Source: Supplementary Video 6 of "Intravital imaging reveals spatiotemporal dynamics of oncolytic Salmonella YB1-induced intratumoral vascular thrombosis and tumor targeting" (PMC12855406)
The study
The authors implant human MDA-MB-231 breast cancer cells (nuclear tdTomato, red) under a dorsal skin-fold window chamber in nude mice, inject EGFP-labeled YB1 intravenously, and film bacteria, tumor and blood vessels in the living animal. YB1 carries the essential gene asd under a hypoxia-inducible promoter.

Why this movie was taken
It is a second example of tumor-associated vessels that the authors call "Maze Structure", meaning tortuous, disordered vessels. Only a green fluorescence view is shown, in one panel; EGFP (green) reports YB1. The tdTomato tumor signal and bright field are not shown. The paper does not say what the broad, diffuse green areas are, and no vessel is labeled in the frames. The general protocol is 5×10^7 cfu by vein, 7 days after tumor implantation; the time after injection is not stated for this movie. The printed clock runs from 0 to 8 min 49 s over 451 frames (about 1.2 s apart on average). Scale bar 100 µm.

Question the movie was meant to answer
How do YB1 bacteria move and distribute over several minutes in tumor vessels of this shape?

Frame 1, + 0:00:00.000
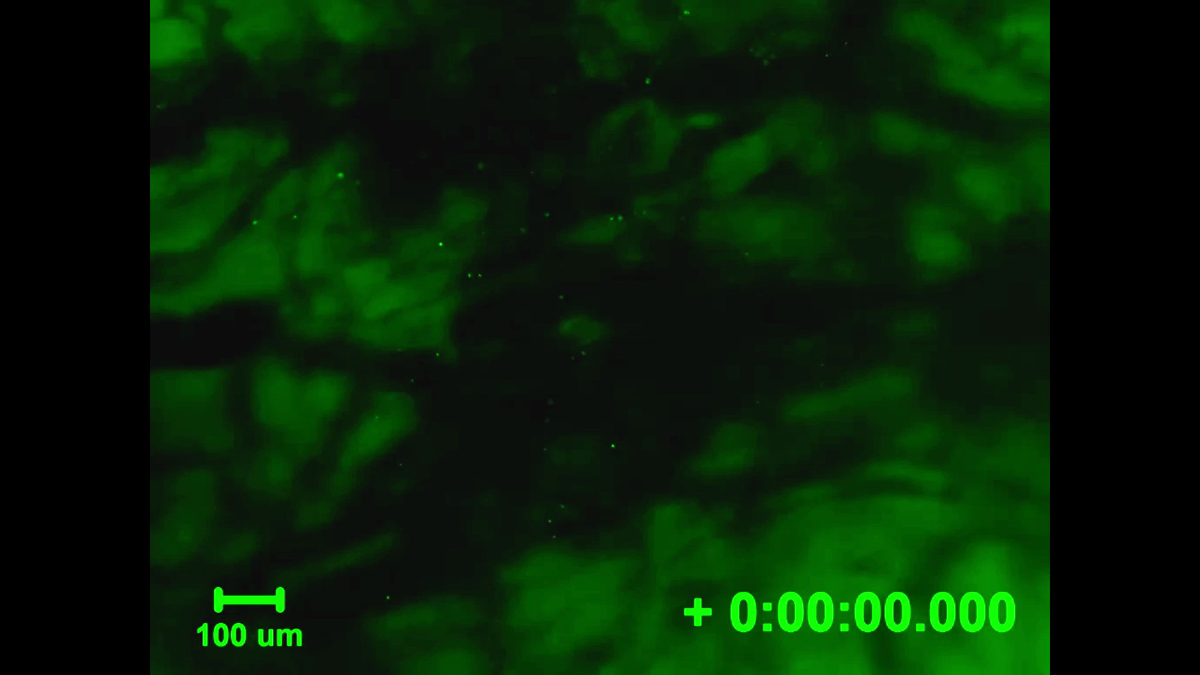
YB1 *Salmonella* are inside a living breast tumor, apparently as sparse single cells or small clumps: the EGFP signal includes a few dozen separate points, each only a few micrometres across, and no large colony is evident. Several lie in the dark, irregular gaps between broad hazy patches, and others overlie the patches. The gaps may include blood-filled vessels, since blood absorbs excitation and emission light, and the patches may be autofluorescent tissue or out-of-focus signal. With no vessel label, neither can be confirmed, so patch brightness should not be read as bacterial load.

In tumors generally, vessels are tortuous, leaky and unevenly perfused. Flow can slow, stall or reverse, leaving hypoxic tissue nearby. YB1 exploits this: asd is needed to make diaminopimelate for its cell wall, and tying asd to a hypoxia-inducible promoter restricts growth to oxygen-poor sites. Bacteria injected by vein must first arrive in blood, then stick to the vessel wall or escape through it. Nine minutes is too short for much growth, so the movie mainly probes transport and retention.

A single frame cannot separate flowing bacteria from arrested ones. Points that persist in place would suggest adhesion or trapping; points that shift along shared paths would trace perfused channels.

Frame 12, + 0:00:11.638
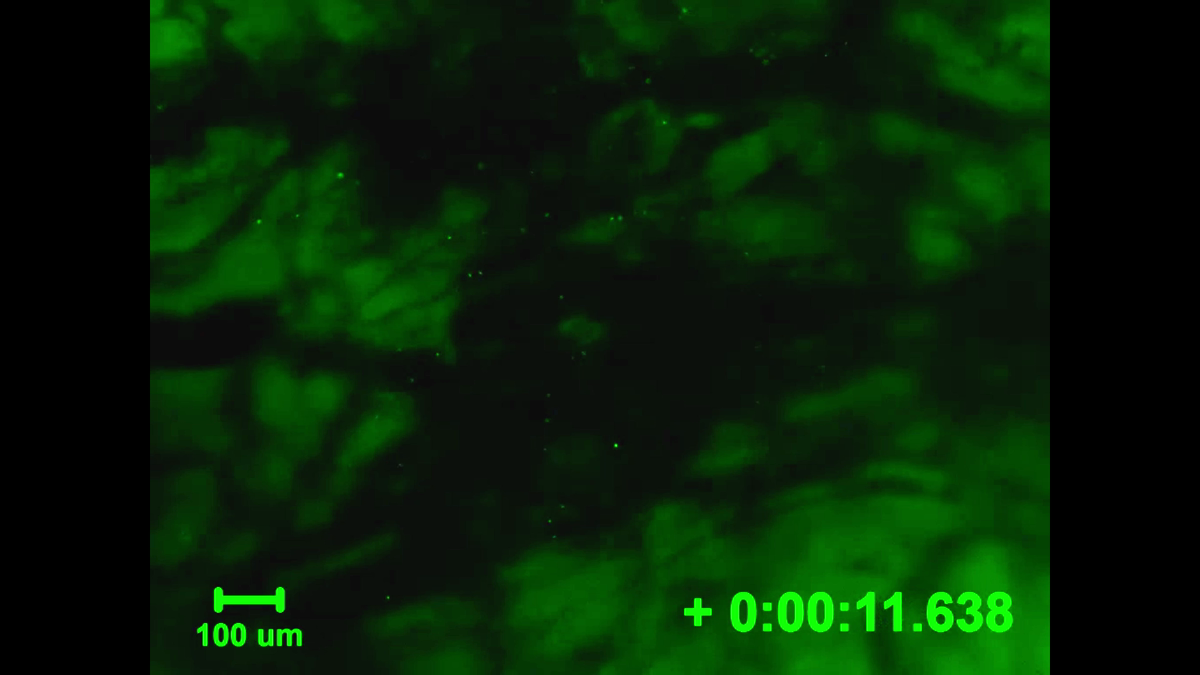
Most YB1 are being held in place rather than carried along by brisk blood flow. Several of the bright points, including close pairs in the dark gap, keep their positions for nearly 12 s. In perfused capillaries, blood typically moves at hundreds of micrometres per second, so freely carried bacteria would have crossed or left the field. These cells are probably stuck to vessel wall, wedged, lodged in tissue, or sitting in stalled plasma.

A few YB1 do creep. One beside the left-hand tissue patch appears to shift about 15 µm, roughly 1 µm/s, while its neighbours stay put, so whole-tissue drift cannot explain it. That is also well below Salmonella's usual swimming speed of tens of micrometres per second, and may reflect slow plasma, rolling or weak tethering. Near the upper tissue patches, another point becomes distinct late in the interval; it may have arrived there or moved into focus. The broad patches barely change, which fits tissue background.

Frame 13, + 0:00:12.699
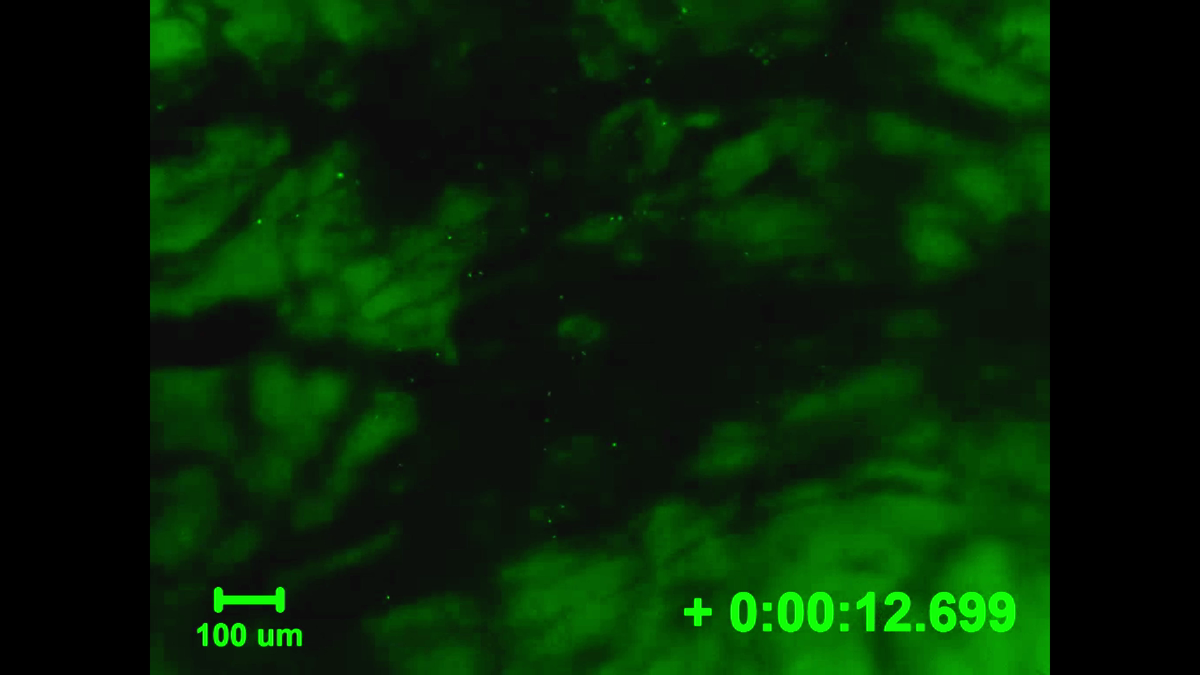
YB1 do not visibly redistribute over this 1.1 s. The close pairs in the dark gap, the isolated bright point farther down it and the points over the left-hand tissue all keep their places to within a few micrometres. Bacteria carried at even a slow capillary speed of 100 µm/s would have moved about a scale-bar length, so this supports arrest or near-stagnant fluid for the cells that can be followed. It does not rule out flow nearby, because a fast bacterium could cross between exposures or blur too faintly to register.

The broad tissue patches toward the lower right also stay in place. Their edges and texture change slightly with no accompanying bacterial movement, which is more likely a small focus or video-compression effect than EGFP spreading through the tissue. One second is too short to tell firm adhesion from a brief pause in flow.

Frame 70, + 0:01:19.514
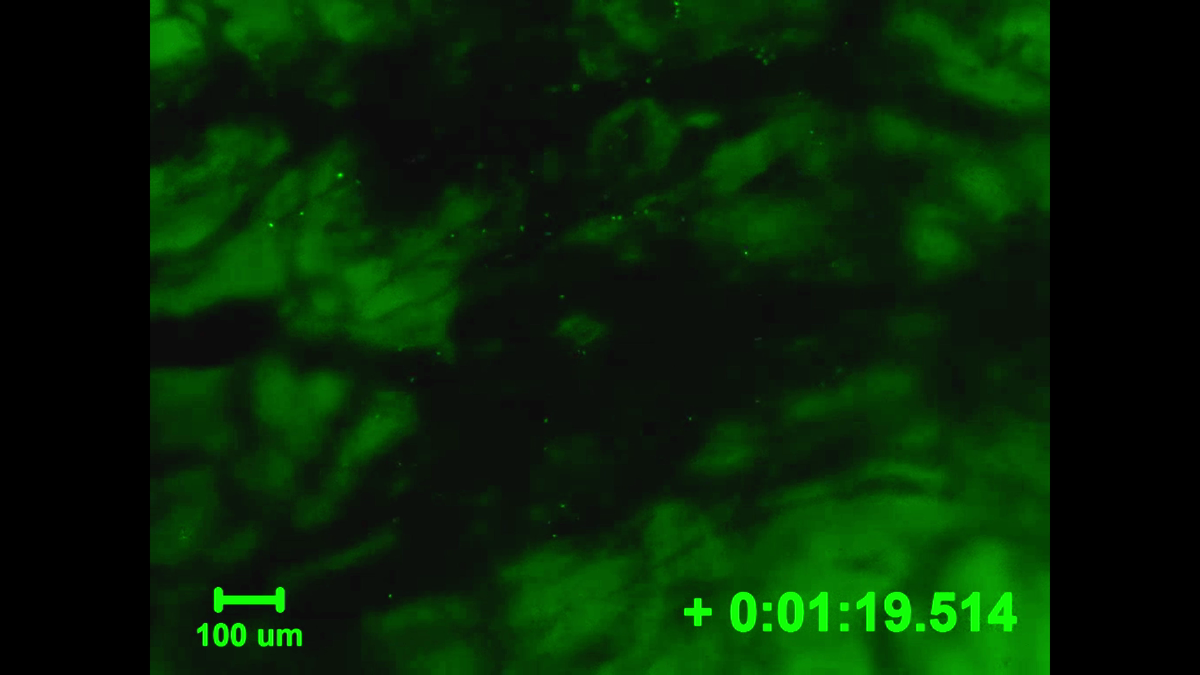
YB1 are travelling along narrow shared lines through this tumor region while many others stay arrested. The close pair near the tip of the left-hand tissue sets off in single file across the dark gap. The front cell creeps at about 0.4 µm/s until 0:40, then speeds up and has gone about 120 µm by 1:19.5, close to the central patches; the rear cell follows the same line. A slow channel with brief wall contacts would explain this. In living mice, Borrelia dragging along vessel walls takes 3-20 s per 100 µm (PMC2542414), and an undirected swimmer would be less likely to be followed on the same line.

The isolated cell farther down the gap slips off near 0:16. Two points are there by 0:20 and leave on diverging lines; one covers about 160 µm in all at roughly 9 µm/s, as cells parting at a vessel fork might. Below the upper tissue, another crosses about 160 µm in the opposite sense and then stops, so direction differs between routes.

The bright cell at the upper edge of the left-hand tissue and the short central row hold still, as expected of adhesion or trapping. The creeping cell over that tissue advances about 20 µm.

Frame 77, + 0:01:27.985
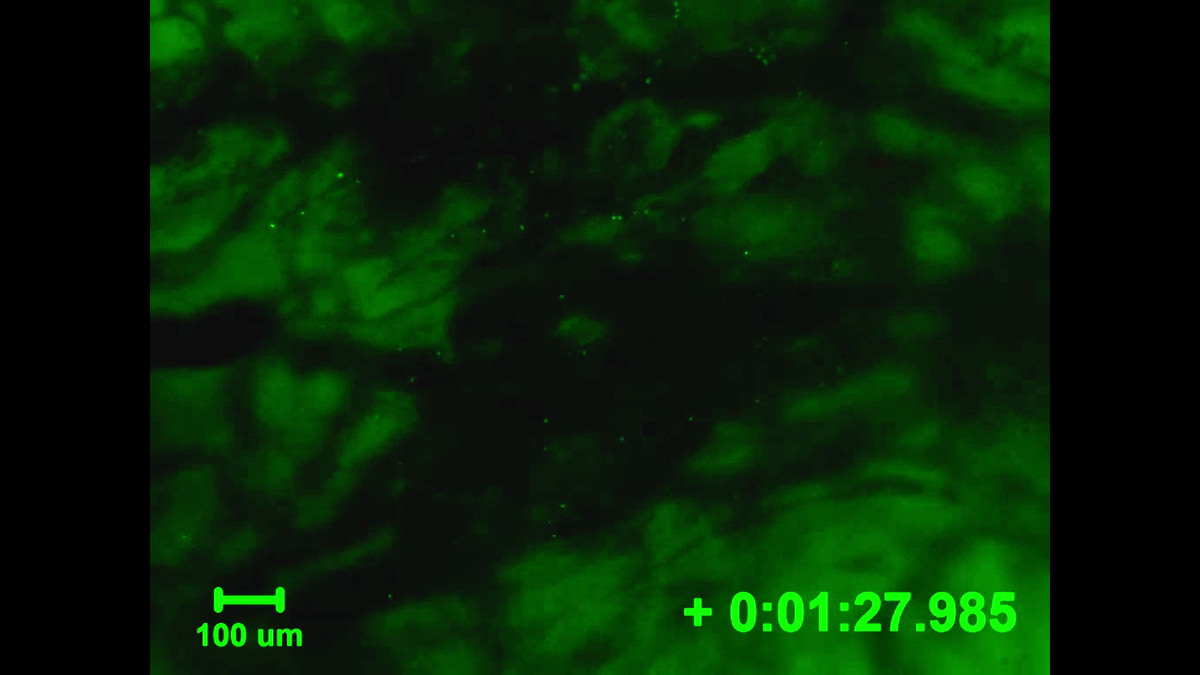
YB1 from the former close pair now run in single file along the gap side of the central patches. Between 1:19.5 and about 1:25 the rear cell covers roughly 110 µm at 20-25 µm/s, closing on the front one, and both smear along their line of travel. They pass the central row without stopping. This is far faster than a crawling host cell, since patrolling monocytes move at only about 10 µm/min in healthy lung capillaries (PMC8485030). With two cells on one line, slow plasma flow or dragging along a wall fits best, although Salmonella can swim this fast.

Above the lower-right tissue, a cell that has been travelling for several seconds brightens and pauses at 1:20.6-1:21.8, then is lost. A fleeting wall contact would look like this. In the gap's lower part, a point appears by 1:25 and moves several micrometres by 1:28, so it is passing rather than captured.

The bright cell on the left-hand tissue, the short central row and several single cells in the gap stay put. Flow and firm retention therefore appear to exist side by side, within tens of micrometres.

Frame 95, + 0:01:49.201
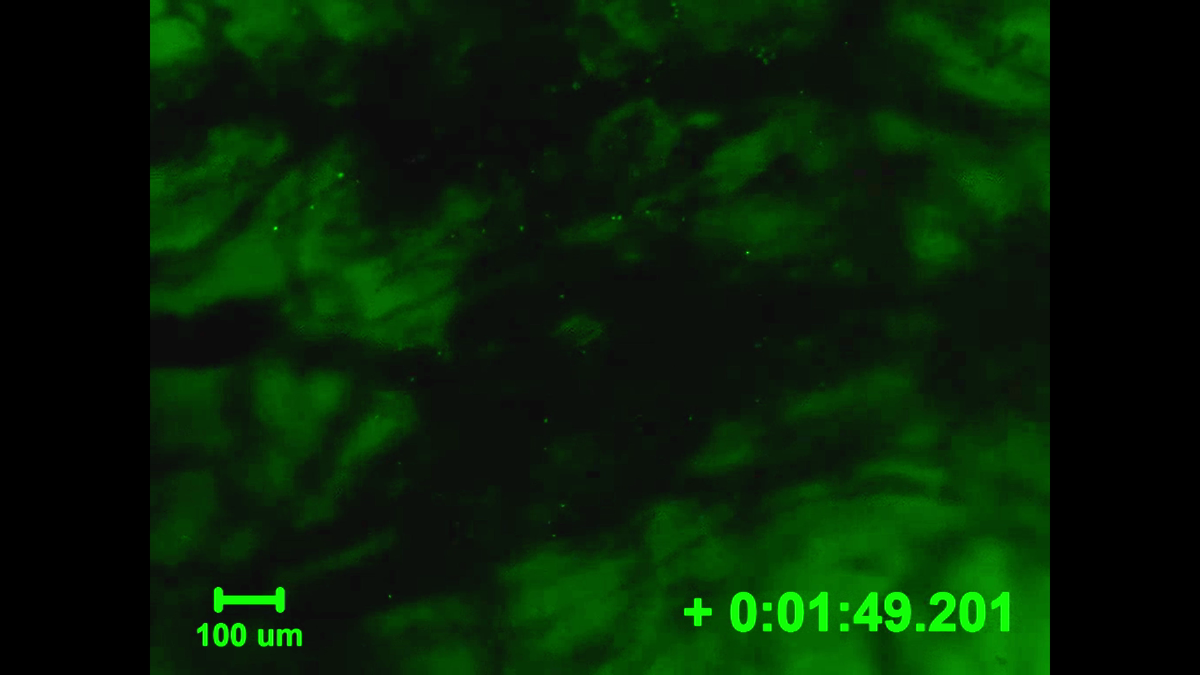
YB1 remain mostly arrested over these 21 s, but one more cell runs along the route used by the former pair. It passes just above the right part of the central row from about 1:29 and covers more than 60 µm by 1:36, near 8 µm/s, before it is lost beyond the row. It may be a member of that pair. Another cell just above the row advances about 25 µm in the same general sense, at about 1-2 µm/s. Shared direction at different speeds would fit slow flow with varying wall contact.

The bright cell at the upper edge of the left-hand tissue, the row itself and several single cells in the dark gap keep their places, as held cells would beside a moving stream.

Over the left-hand tissue, one cell shifts only about 5-7 µm. A neighbour sits almost still until about 1:42, then moves some 15 µm in 7 s. Such a start after a long pause suggests a loosening tether or a brief push by plasma. A few other points dim or vanish, which detachment and loss of focus explain equally well.

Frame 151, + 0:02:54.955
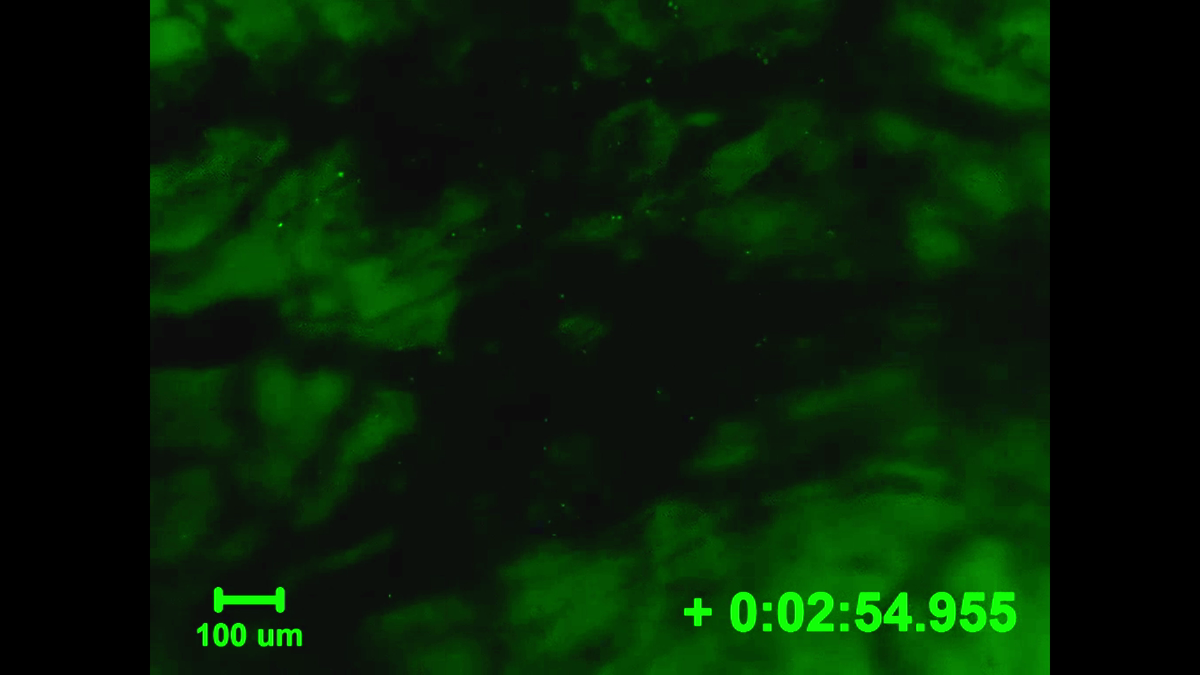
YB1 enter a quieter spell, staying mostly arrested for 66 s. The bright cell at the upper edge of the left-hand tissue and the short central row have held since the start, and several single cells in the dark gap also remain. Lasting attachment or trapping now explains these better than a pause in flow.

The slow movers nearly all come to rest. The creeping cell over the left-hand tissue gains about 7 µm and stops near 1:59, and its neighbour gains about 12 µm and stops near 2:07, as if both tethers had tightened. A cell just above the row edges about 20 µm onward before it is lost. Near the upper-right tissue another creeps about 20 µm away from the row. No cell makes a long run, so either flow here has slackened or few new bacteria are arriving.

In the gap, a point appears near 2:27, shifts about 15 µm and stays from 2:33. It lies on the line taken by one of the cells that left this area near 0:20, so repeated delivery along one channel is plausible. With so few movers, direction cannot be judged afresh here.

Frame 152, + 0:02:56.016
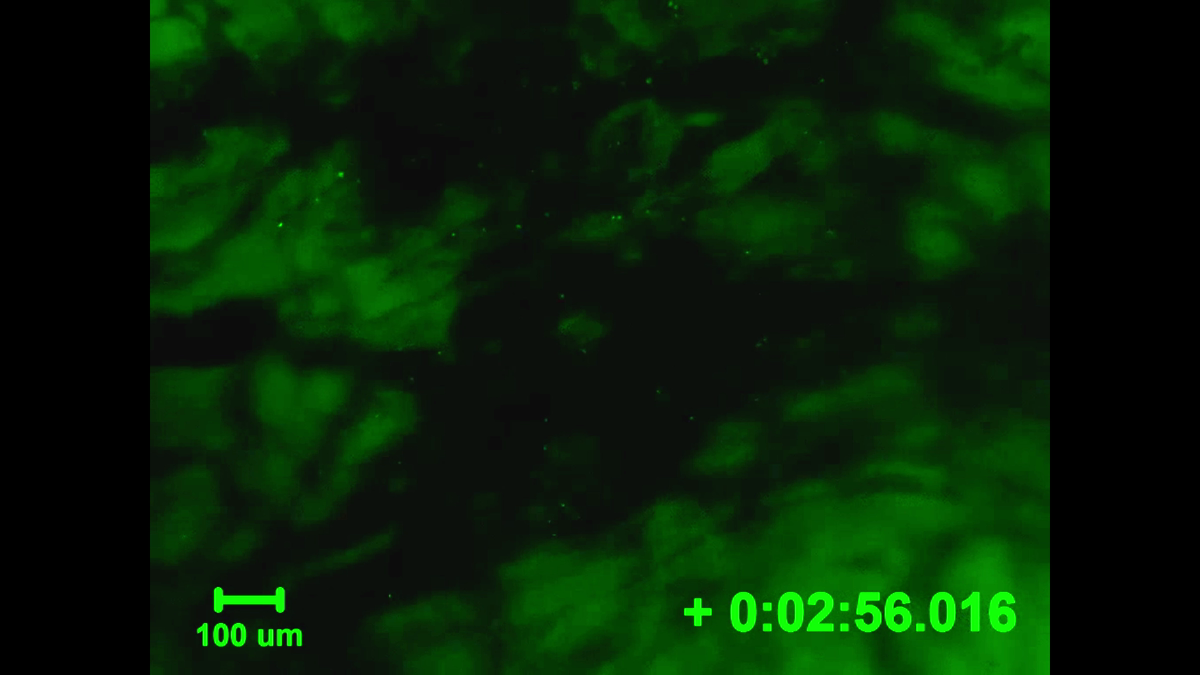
YB1 do not visibly redistribute over this 1.1 s. The bright cells on the left-hand tissue, the short central row, the close pair in the gap above the lower-right tissue and the lone cell low in the gap all hold position to within a few micrometres. This adds little to the minute-scale evidence for retention, but it shows no abrupt release or burst of flow among the cells that can be followed. One point below the upper-right tissue looks dimmer without moving, which one frame cannot distinguish from a small focus change or flicker.

Across the field, the broad patches change slightly in outline and texture while nearby bacteria stay fixed. Compression is the likeliest cause; slight motion of tissue at another depth is possible. Either way, this is not evidence of EGFP release or bacterial spread. The interval remains blind to fast cells too faint or blurred to register.

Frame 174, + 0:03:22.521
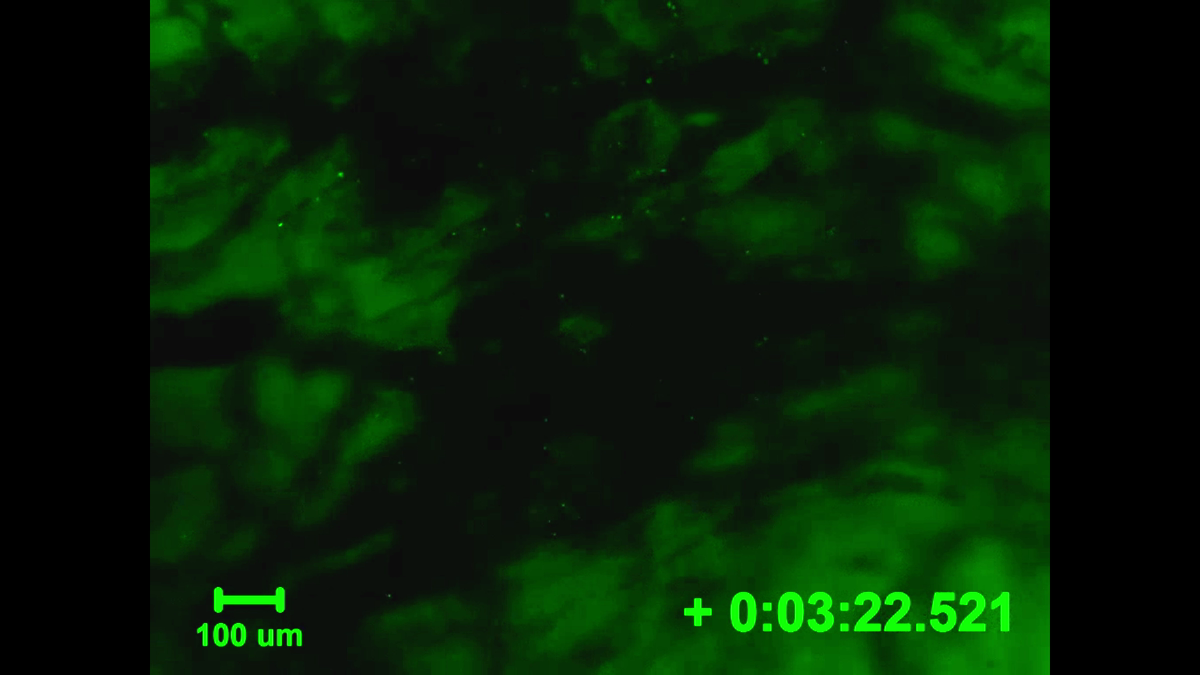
YB1 resume passing the central row, all in the same sense, while most other cells stay arrested. One point reaches the strip just above the row by 3:01 and stays there to the end. From the same moment another runs about 80 µm along this strip by 3:12, near 8 µm/s, and a third covers over 100 µm between 3:16.5 and 3:22.5, near 18 µm/s. Three cells moving the same way within half a minute point to a perfused channel, with one cell caught on or near its wall; independent swimming would be less likely to share a direction.

The two bright cells on the left-hand tissue, the row members and several single cells in the dark gap hold position beside this traffic. Near the upper-right tissue the slow cell creeps roughly another 20 µm, still heading away from the row.

The close pair above the lower-right tissue weakens near 3:10 but is visible again at the same place by the end. Bobbing on a tether or a small focus shift would do this, so a fading point is not by itself proof of detachment.

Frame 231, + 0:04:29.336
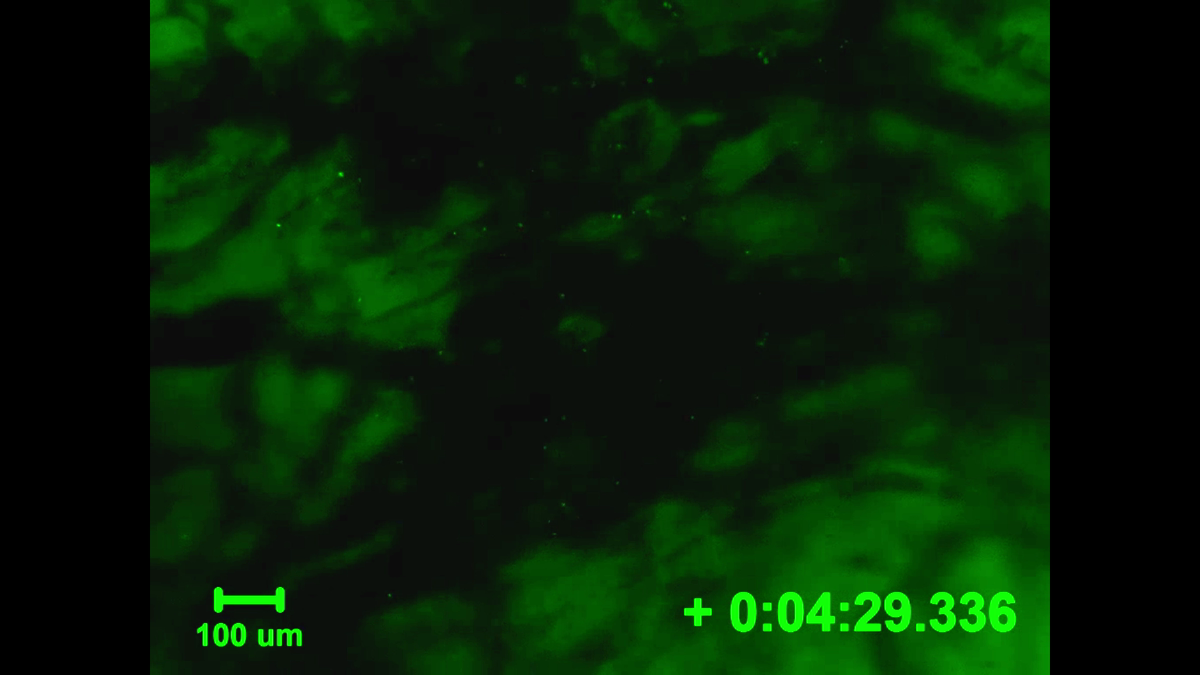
YB1 keep moving along set routes between long-held cells over these 67 s. A new cell starts where the first close pair once sat, at the edge of the left-hand tissue, and follows their line for about 50 µm between 3:42 and 4:01, at 2-3 µm/s. Above the central row, the cell caught near 3:01 lets go after about 3:40 and moves nearly 50 µm onward in the same sense as earlier passers, while another passes quickly below it. Repeated use of one line in one direction is strong evidence for a slow channel.

Low in the dark gap, a cell moves the opposite way, about 75 µm between 4:05 and 4:29 at roughly 3 µm/s, so neighbouring routes need not share a direction. Tortuous, branching vessels would produce this.

The point seen beside the close pair at 3:56 is also a passer, advancing toward the pair for a few seconds before it is lost.

The bright cell at the upper edge of the left-hand tissue, its lower neighbour, the central row and the cell beside the lower-right tissue stay within a few micrometres, so attachment persists beside transport.

